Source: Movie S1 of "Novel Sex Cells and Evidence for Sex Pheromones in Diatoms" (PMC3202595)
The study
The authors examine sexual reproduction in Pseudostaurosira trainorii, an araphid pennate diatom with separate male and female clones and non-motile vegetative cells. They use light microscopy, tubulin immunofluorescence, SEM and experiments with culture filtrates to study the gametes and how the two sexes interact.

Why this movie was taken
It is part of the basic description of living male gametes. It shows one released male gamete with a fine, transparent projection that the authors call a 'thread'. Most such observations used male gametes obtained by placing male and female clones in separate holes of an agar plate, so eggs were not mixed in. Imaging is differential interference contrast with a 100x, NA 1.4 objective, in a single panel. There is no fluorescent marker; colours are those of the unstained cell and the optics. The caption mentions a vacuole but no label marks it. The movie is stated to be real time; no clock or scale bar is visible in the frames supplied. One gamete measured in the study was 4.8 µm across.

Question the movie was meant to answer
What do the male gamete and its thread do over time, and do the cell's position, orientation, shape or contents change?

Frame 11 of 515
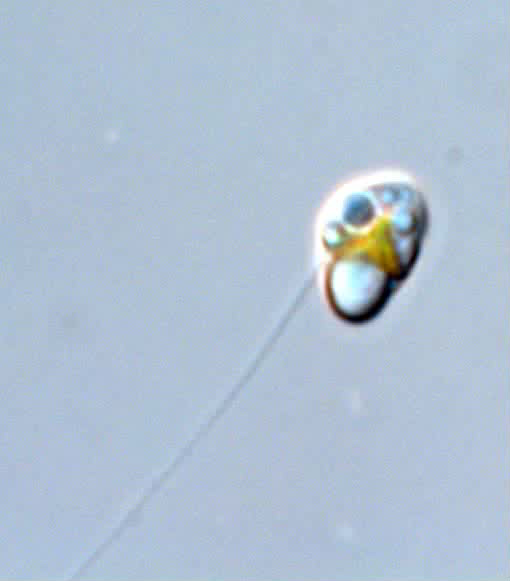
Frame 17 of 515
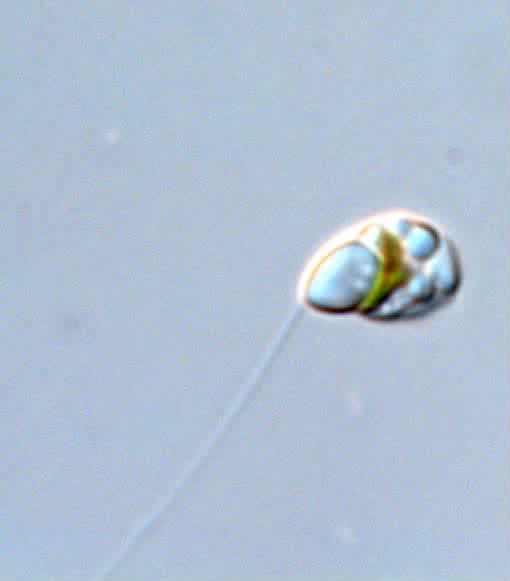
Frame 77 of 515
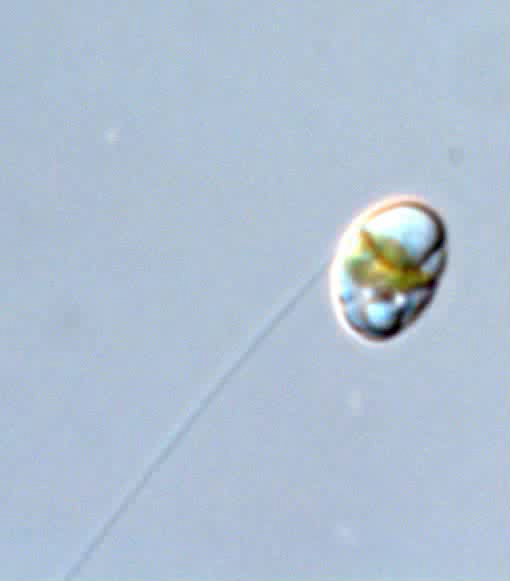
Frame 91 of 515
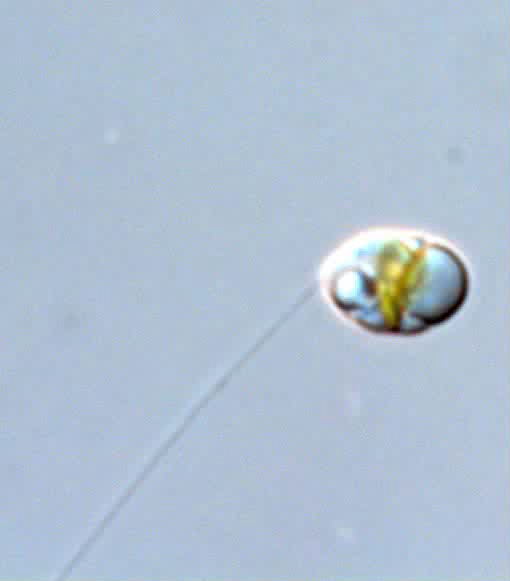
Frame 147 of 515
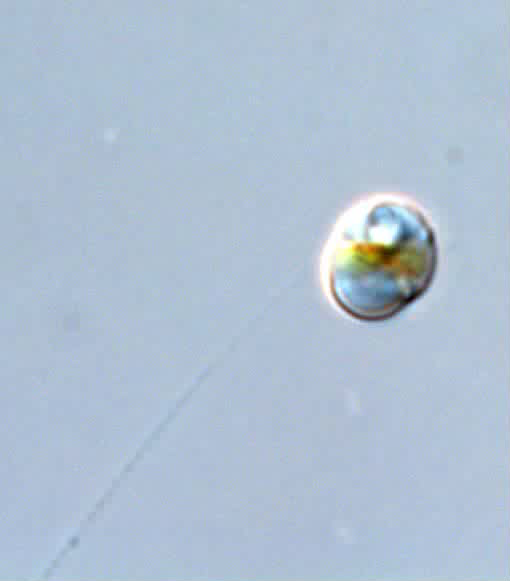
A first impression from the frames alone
Small beads move in both directions along the thread, run in pairs, then stall. Seen: a bead about two and a half cell lengths out drifts slightly inward, reverses near frame 25 and leaves the field. A second bead emerges beside the cell near frame 78 (on the thread in frames 89-103) and runs outward, with another ahead of it. It then sits almost still near the field edge from about frame 160 to 250. The background describes only a plain transparent thread, so moving swellings are unexplained. Inference: they may be cargo on an internal microtubule track, membrane swellings, or fixed marks on a thread that slides or grows. Bidirectional bead movement is established in microtubule-rich projections such as flagella and foraminiferan reticulopodia. Here it occurs in a male cell without visible flagella.

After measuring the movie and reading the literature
Beads ride a diatom gamete's sliding thread
Small swellings on the thread of a diatom's male gamete move out and back because they are carried along as the thread itself is put out and pulled in, which the authors already reported; the thread can also run out while the cell is spinning.

The male gamete of Pseudostaurosira trainorii puts out a long thread containing microtubules and pulls it back. This is how it moves and catches eggs. The first reader saw beads moving both ways along the thread and considered cargo transport.

The beads are real: 3 of 3 lie on the thread. The first creeps in a little, turns at about frame 26 and leaves by frame 47. Bead A appears beside the cell at frame 79, follows bead B outward at about 1 µm/s by my calibration, stands nearly still from frame 160 to 245, then returns and fades. Distances from the cell centre exclude cell movement as the cause of the outward runs.

The test that failed comes first: for bead 1 I could not find a second mark moving with it, so its riding with the thread is inferred. Nor was the A-B spacing constant; it grew from 74 to 86 pixels. For bead A during the stall, the best neighbour shares its position (correlation 0.98) and steps (0.91); two other marks were tracked poorly (0.42 and 0.20 for steps). No marks pass or oppose each other. A sliding thread with fixed marks is the best reading, at about 90%.

The source paper already reports it. It names these swellings condensates, says they move out with the extruding thread and fade on retrieval, shows the sequence in Fig. S7, shows folded thread by SEM and tubulin in the beads (Fig. 7). Movie S2 has no clear travelling bead. The nearest outside paper opened, on Tabularia, has none in the passages read.

One detail differs from the text, which lists extrusion with no spinning. In this cell both spinning outward runs, frames 26-46 and 79-100, occur while the cell turns clockwise at every step, with the thread leaving from the flank where that turn should wind it in. Fig. S7 also shows a cell turning while its bead moves out. This is not a rule: the thread here kept running out in frames 126-150 with almost no spin, and the Movie S2 cell extruded its thread with only 8 degrees of turning. In S2, strong spinning goes with retrieval, as the authors say.

Seen: beads, their paths, and spin sense in one cell. Untested: what drives the thread, whether it also grows, and where the tip is. The finding as given is ordinary for this paper. The leftover is a small correction: extrusion may occur with or without spinning.

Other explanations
1. Cargo moving on a static internal microtubule track: about 5%. Against: marks do not pass or oppose each other, and beads contain tubulin. For: bead 1 has no detected companion, and A-B spacing is not constant.
2. Drifting particles or focus artefacts: about 1%. Beads stay on the thread while field specks stay put.
3. Swellings propagating along a still thread: about 4%. Against: shared jitter with d2. Not excluded for bead 1.
4. Cell movement alone: rejected for A (distance changes about 300 px) and for bead 1's outward run (about 90 px).

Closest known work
PMC3202595 (source, opened): same beads, same out-and-back behaviour, same explanation. Left over: a sentence of the text disagrees with this movie on spinning during extrusion.
PMC4081721 (opened at passages), nearest outside paper: Tabularia fasciculata male gametes spin and jump by extending and retracting pseudopodia. No beads or spin-versus-extension analysis in the passages read.
PMC5558960 (opened at passages): only cites Pseudostaurosira for motile non-flagellated male gametes.
PMC9767927 and PMC7244531 (not opened, abstracts): motor torque on microtubules in vitro.

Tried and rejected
Gain-boosted sheets were saturated. The first tracker jumped lines after frame ~132; tracks in a check are anchored by hand on the kymograph, so their paths are guided. Windowed shift test: r 0.47 against a shifted maximum of 0.23, weak because the proximal match averaged only 0.49. Search for a mark moving with bead 1: negative. Reaction-drive as a general cause of spinning: not supported, because outward flow continued without spin in S1 frames 126-150 and in S2. In S2 the cell spun strongly only around retrieval (192 degrees in frames 1-27, 724 in frames 589-653), which agrees with the paper. In S1 frames 100-126 only 69% of steps were clockwise, so that interval is not counted as a spinning run. Spin sense was confirmed by eye.

